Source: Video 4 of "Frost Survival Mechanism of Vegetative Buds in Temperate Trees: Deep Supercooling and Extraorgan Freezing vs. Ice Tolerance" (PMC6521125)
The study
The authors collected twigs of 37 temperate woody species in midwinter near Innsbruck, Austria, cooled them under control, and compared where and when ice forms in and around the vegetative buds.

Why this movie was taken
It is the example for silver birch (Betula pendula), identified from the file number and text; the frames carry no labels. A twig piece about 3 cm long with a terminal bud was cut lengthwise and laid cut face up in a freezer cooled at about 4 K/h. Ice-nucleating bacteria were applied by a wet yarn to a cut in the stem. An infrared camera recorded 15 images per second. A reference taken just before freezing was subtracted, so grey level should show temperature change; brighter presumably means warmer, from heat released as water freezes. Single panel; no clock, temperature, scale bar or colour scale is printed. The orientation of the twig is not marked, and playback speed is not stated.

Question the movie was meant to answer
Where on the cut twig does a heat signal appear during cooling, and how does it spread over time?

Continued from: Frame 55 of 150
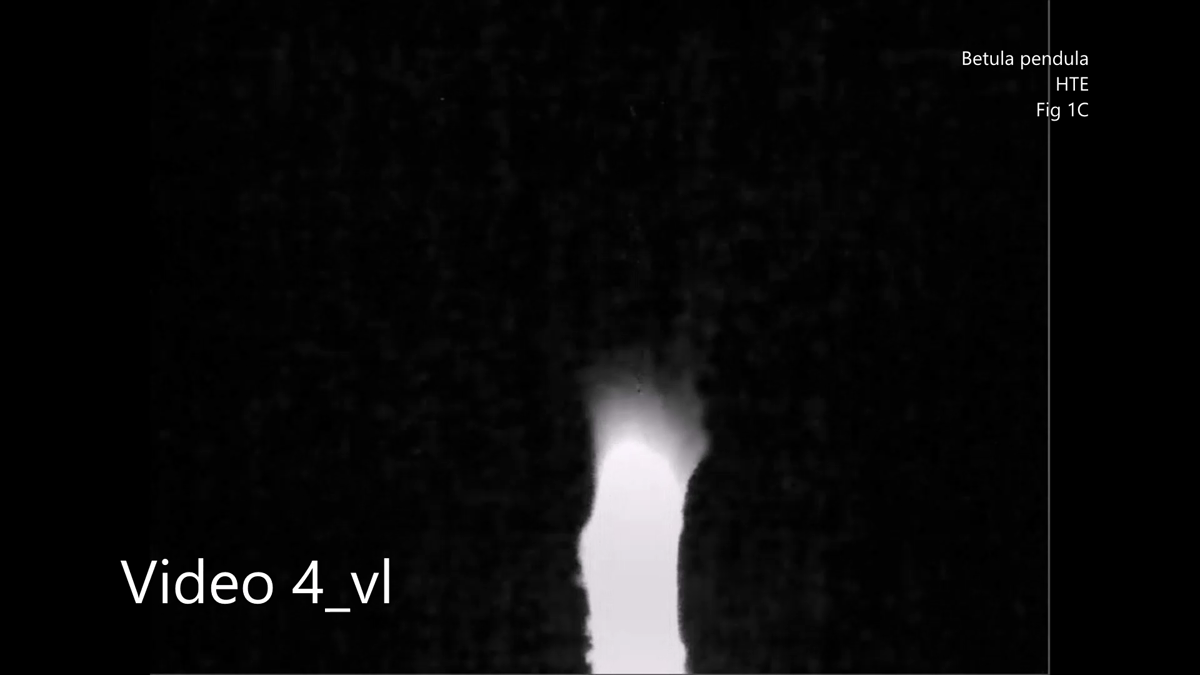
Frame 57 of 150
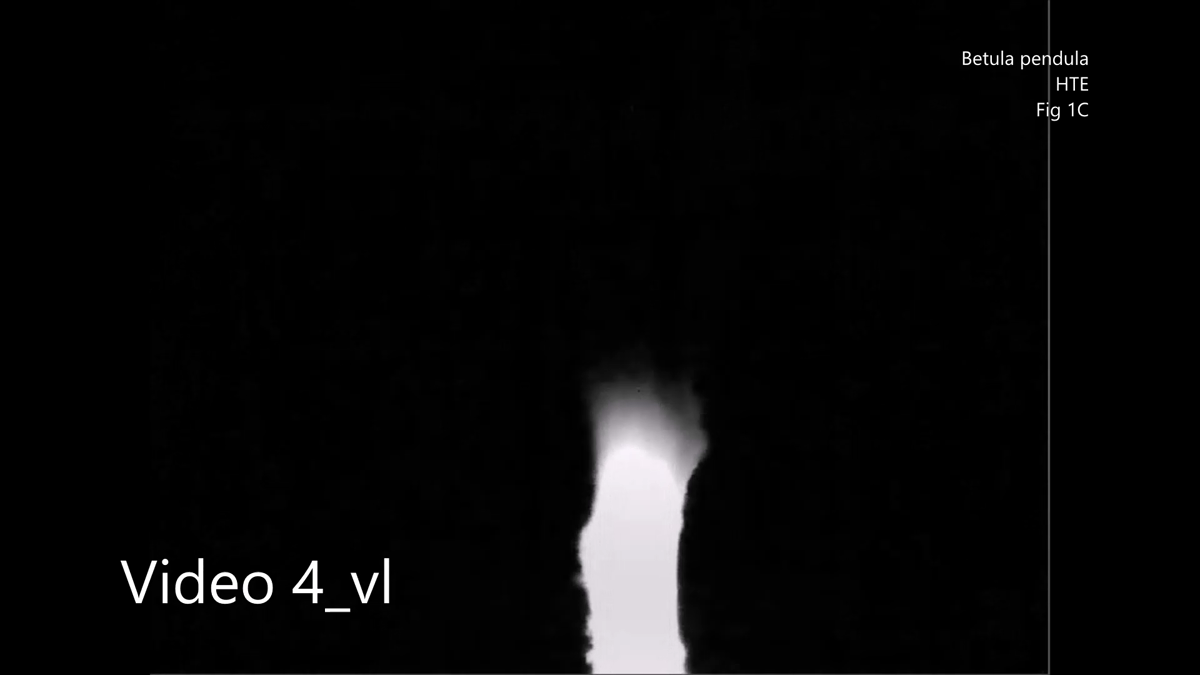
Ice in the birch stem makes no detectable progress over this short interval, and the tissue ahead of it, probably the bud, shows no new heat source. The strongly warmed core keeps its rounded shape. Its tip draws back very slightly, but the background darkens across the whole field at the same time, so a baseline or grey-scale shift explains this better than cooling, and ice would not melt back in a freezer. The faint wisps farther along vanish with the background, because the field now sits at the display's floor; weak warmth in the bud would vanish too, so its absence here is not informative.

The softer warmth ahead keeps its smooth gradient and its flare on one flank, still consistent with heat conducted from the frozen stem. My earlier notes treated the core's tip too much like the ice edge: it is only a temperature contour, so the true ice limit could lie somewhat behind or ahead of it. The stall therefore remains compatible with a barrier at the bud base but does not locate one.

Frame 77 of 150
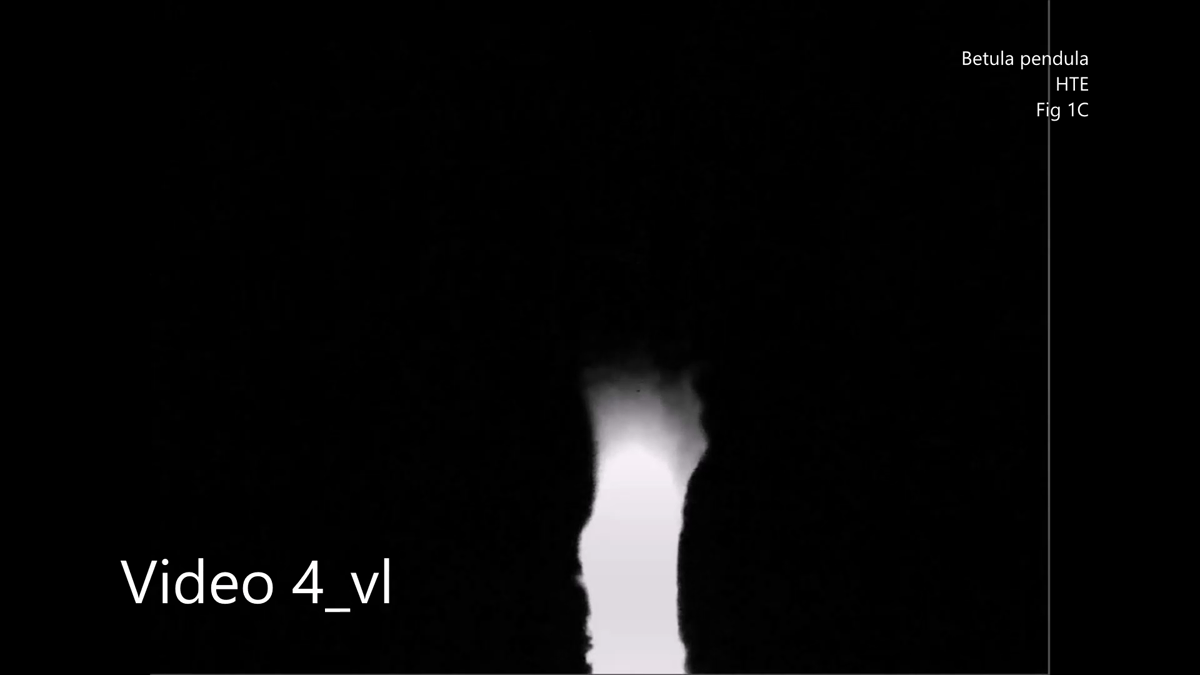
Ice in the birch stem still makes no detectable advance, while heat probably keeps seeping from it into the adjoining tissue, likely the bud base. The strongly warmed core holds its position, its tip only becoming slightly more pointed and less sharply bounded. Ahead of it, the softer warmth fills in sideways and its outer edges become clearer, yet its far limit gains almost no ground. The gradient I called steady is therefore still evening out slowly.

That pattern fits conduction into unfrozen tissue, with heat lost to cold air as it spreads; gradual freezing within the same zone is not excluded. The flare on one flank brightens slightly but stays dimmer than the axis, perhaps because it is a scale base in poor thermal contact.

The stem remains warm enough to fill the display, so its own heat balance cannot be followed. No second heat source appears farther along the bud, although the dark end of the display is cut off too and would hide weak warmth. A barrier at the bud base stays plausible but unproven.

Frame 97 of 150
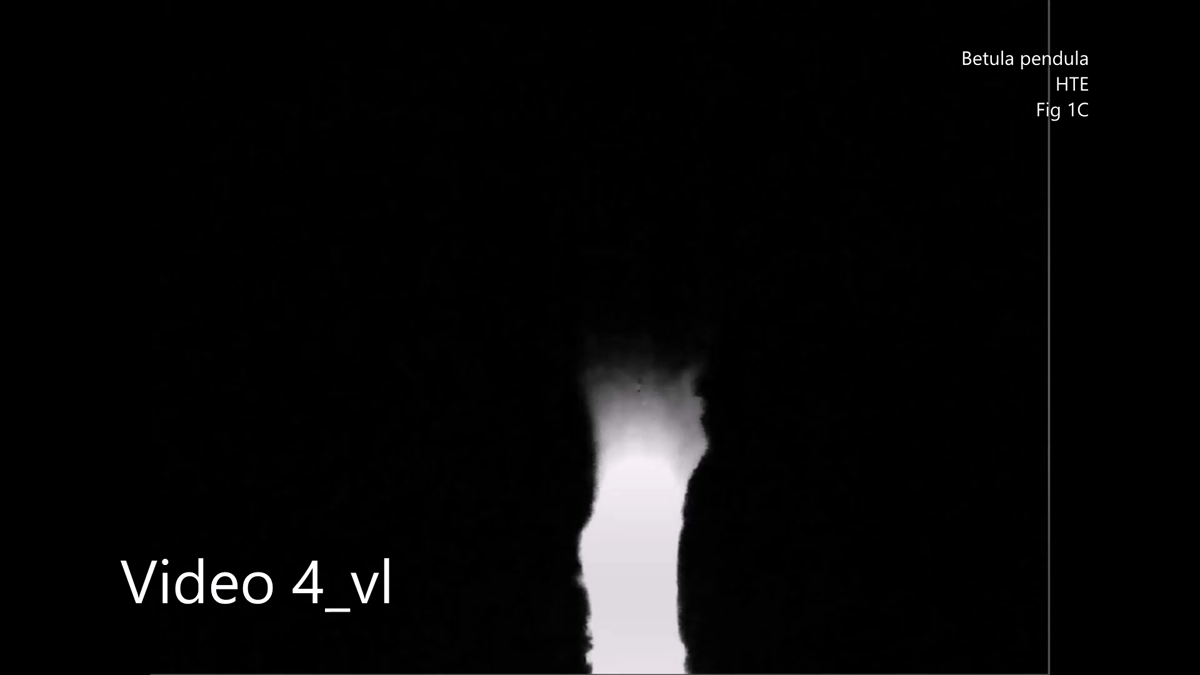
Heat keeps flowing out of the frozen birch stem, and late in the interval its leading end begins to cool. At first the tissue near the front warmed slightly: fainter warmth reached farther into the probable bud base while the core's tip stood still or edged forward. Only afterwards did the strongest warmth at the tip draw back and flatten, while the faint warmth kept most of its gain. The field stays equally dark throughout. A simple grey-scale offset should move near and far tissue together, so it explains this opposite behaviour poorly, although the display's cut-offs leave some doubt.

Cooling behind and warming ahead is what conduction should produce once freezing near the tip slows and its latent heat runs down. The ice itself need not retreat. An advancing ice front should carry a sharp warm edge forward, and none appears, so conduction gains further support, though weak, slow freezing ahead remains possible.

The flank flare also brightens and its ragged margin sharpens, as if a scale base were warming late through poor contact. The rest of the stem still fills the display, so any cooling there is hidden. No separate source lights up within the bud, which remains compatible with ice being held at its base.

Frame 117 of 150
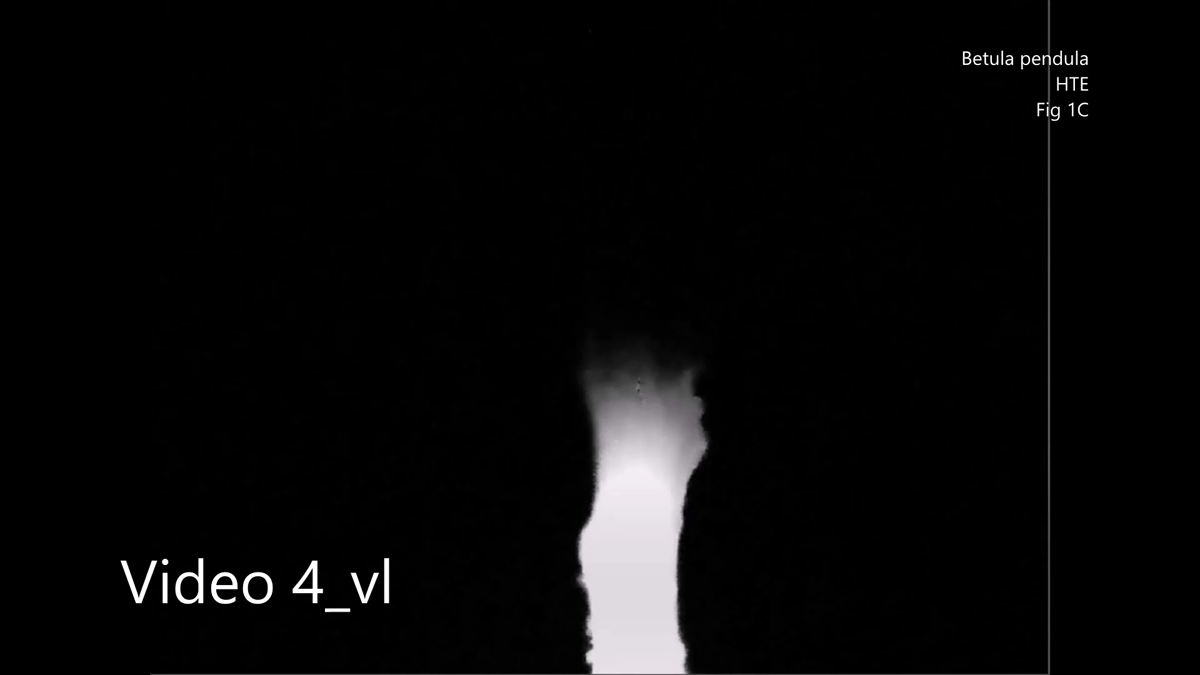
The leading end of the frozen birch stem keeps cooling gradually, probably because freezing there now releases less heat than the tissue loses to the freezer and the adjoining bud base. The strongest warmth draws back a little farther along the axis, steadily rather than in one step, and its rim grades more softly into the tissue ahead.

The fainter warmth in the probable bud base no longer gains ground, and the flank flare now dims modestly after its earlier brightening. The supply from the stem is therefore probably weakening: the flare, perhaps a thin scale base exposed to cold air, already loses more heat than it receives, while deeper tissue ahead is about in balance. If ice were still invading the bud base in quantity, its latent heat should hold or extend the warmth there; neither happens, although slow freezing could stay hidden in the gradient.

Farther back the stem remains warm enough to fill the display, which hides modest cooling. The rest of the bud still shows no heat source of its own.

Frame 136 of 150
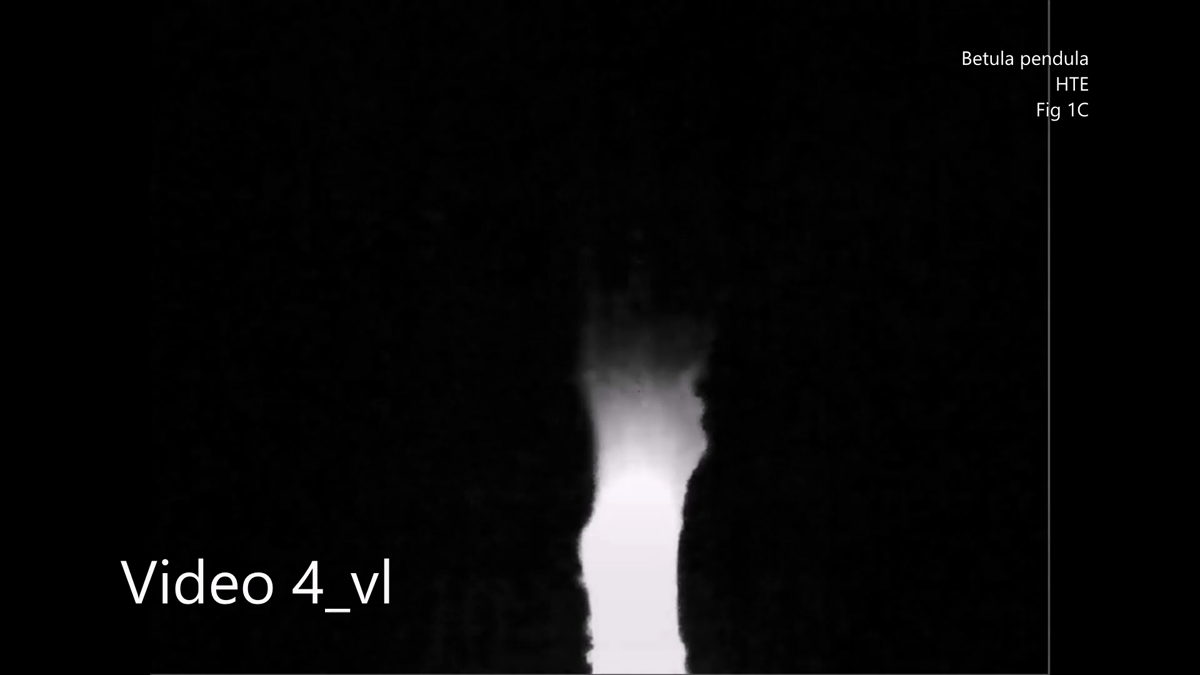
The frozen birch stem keeps warming the tissue ahead of it, but there is no new sign of ice entering the probable bud. The strongly warmed core holds its tip position, so the retreat described earlier has paused or become too small to detect. Beyond it, faint lengthwise streaks appear well into the probable bud, then partly fade. Because the background brightens and darkens with them, a baseline or grey-scale shift probably explains most of this. The stem core's brightening at the end is not heat: it was already at the display's ceiling, and a shading laid over it lifts as the caption overlay fades.

The streaks nevertheless stay within the width of the twig and flare slightly, so the shift has probably exposed weak warmth in bud tissue or scales, most likely conducted from the stem. My earlier limit to the fainter warmth was therefore partly a display threshold. The fall in warmth steepens where the streaks begin, most clearly toward the tissue's margins, perhaps at a junction between tissues that exchange heat poorly. The streaks neither strengthen steadily nor carry a sharp front, so ice exclusion remains plausible but unproven.

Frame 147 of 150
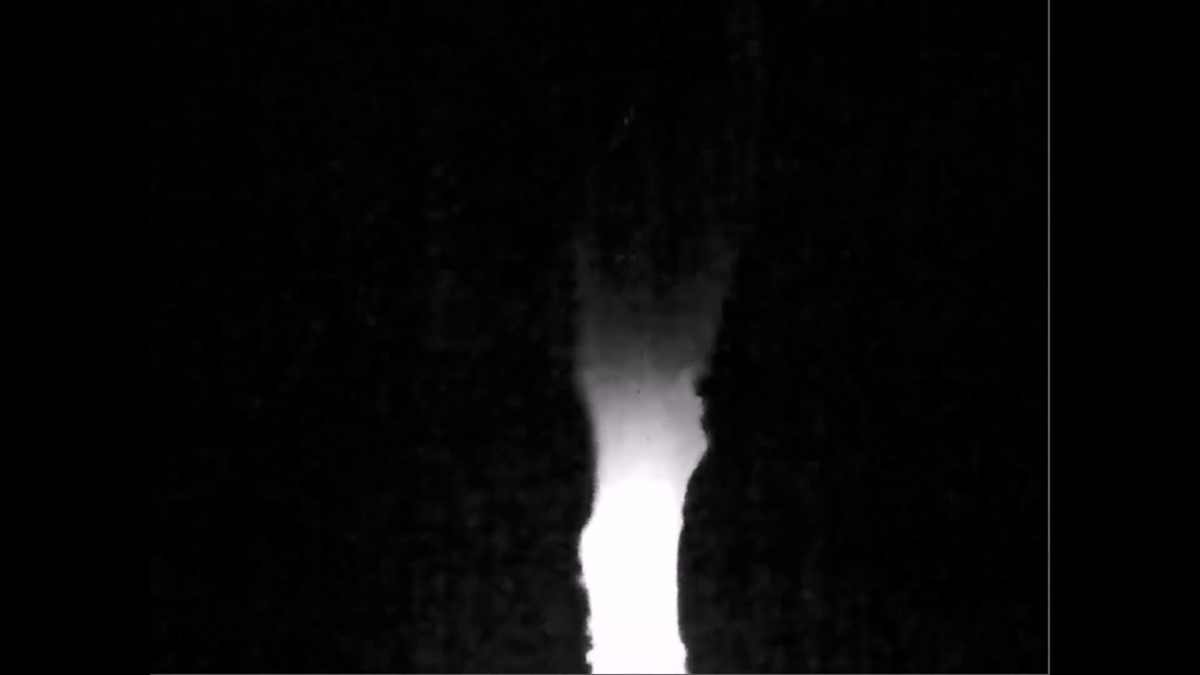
Heat from the frozen birch stem has probably now warmed more of the adjoining bud tissue, still with no sign of a second freezing event. The weak streaks merge into a continuous zone bounded by the tissue's outline, dimming smoothly toward the far end without a sharp advancing edge. That favours conduction over ice invasion, although weak, slow freezing could look alike. The background brightens too, mainly beside the stem, so a baseline or grey-scale shift probably exaggerates the gain. Still fainter traces farther along come and go, and give no evidence of freezing.

The strongly warmed core keeps its tip position. About half a stem width beyond it, the fall in warmth still changes from steep to shallow at the same level. This is a distinct edge at the tissue's margins but only a gentle bend along the axis. Past it the tissue widens to roughly one and a half times the stem's breadth, as a bud with its scales might. I had placed the bud base near the core's tip, but it may instead lie at this bend, with the steep gradient behind it in uppermost stem. A change in tissue thickness, water content or thermal contact could explain the bend; it need not be an ice barrier.

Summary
Supercooled birch tissue stays liquid until ice reaches it. Crystals then grow through connected water, and their latent heat makes freezing visible. The movie has no clock, and each thermal image is shown for two frames, so times here are frame numbers.

Through frame 22 the tissue gave no sustained heat signal. One strip at the far, probably bud end swung from below the reference to above it and back (frames 3–21, peak at 13–14), which is not how freezing tissue behaves. At frame 23 a warm wedge entered from the opposite, presumably stem end. At frame 25 it was running along the axis as two prongs, probably ice in the xylem on either side of the pith, and by frames 29–31 these were nearly level.

The front slowed sharply after frame 31 and the strongly warmed core stopped advancing by about frame 37. It filled in and widened to the stem's edges by frame 51. To frame 77 the softer warmth ahead mostly spread sideways. Fainter warmth reached a little farther between frames 79 and 91; from about frame 89 to 117 the core's tip drew back, as expected when latent heat runs down. From frame 121 weak warmth showed in wider tissue, probably the bud, without a sharp front. Conduction explains this best, though a display shift at the same moment exaggerates it. The core's late brightening (frames 133–143) is the caption overlay fading, not heat.

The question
The movie answers it partly. Heat first appears at one end of the visible twig, presumably the stem side (frame 23), and spreads rapidly along the axis as two prongs (25–31). It then fills the stem's width and stalls. Later, only graded warmth lies beyond, ending in a weak, smooth extension by frame 147. No separate heat source appears in the probable bud. The same study's stone pine movie shows what freezing within a bud looks like: strong warmth enters the bud from several sides and fills nearly all of it. The birch tissue beyond the stall does nothing like this.

Start, direction and stall are clear. Nucleation itself is out of view, and tissue identities are inferred from shape. Warmth marks temperature rather than ice, so the movie suggests ice kept out of the bud but cannot prove it or locate the barrier. In a birch relative, green alder, ice likewise stopped below a supercooled bud (PMC6618773). The display is cut off at both ends: the stem core is saturated, and weak warmth in the bud is hidden between frames 57 and 119. Speed cannot be measured.

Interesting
First, two prongs led the front, one initially ahead (frames 25–31). Separate xylem strands may carry ice independently, with the pith freezing or warming later. I am fairly confident of two paths, less of their tissue. Aligning stained sections or visible-light images with the thermal images would test this.

Second, about half a stem width beyond the core, the fall in warmth changes from steep to shallow where the tissue widens (frames 125–147), near where the softer warmth ended at frames 51–77. It is a clear edge at the margins and only a gentle bend on the axis. It could mark the bud base, a change in thickness or thermal contact, or an ice barrier. I am fairly confident of its position, unsure of its cause. Cryo-microscopy could locate ice on each side; placing ice nucleators beyond the bend would show whether that tissue can freeze, and gently heating an unfrozen twig would test contact.

Third, the core's tip cooled while fainter warmth ahead kept its gain (frames 89–117), and the flank flare dimmed only after frame 97. Water near the tip may finish freezing early, or heat may drain into the bud and on to cold air. My confidence is moderate for the retreat and low for its cause, because saturation hides whether the stem behind was cooling as well. Calibrated temperatures and local water content would separate these.

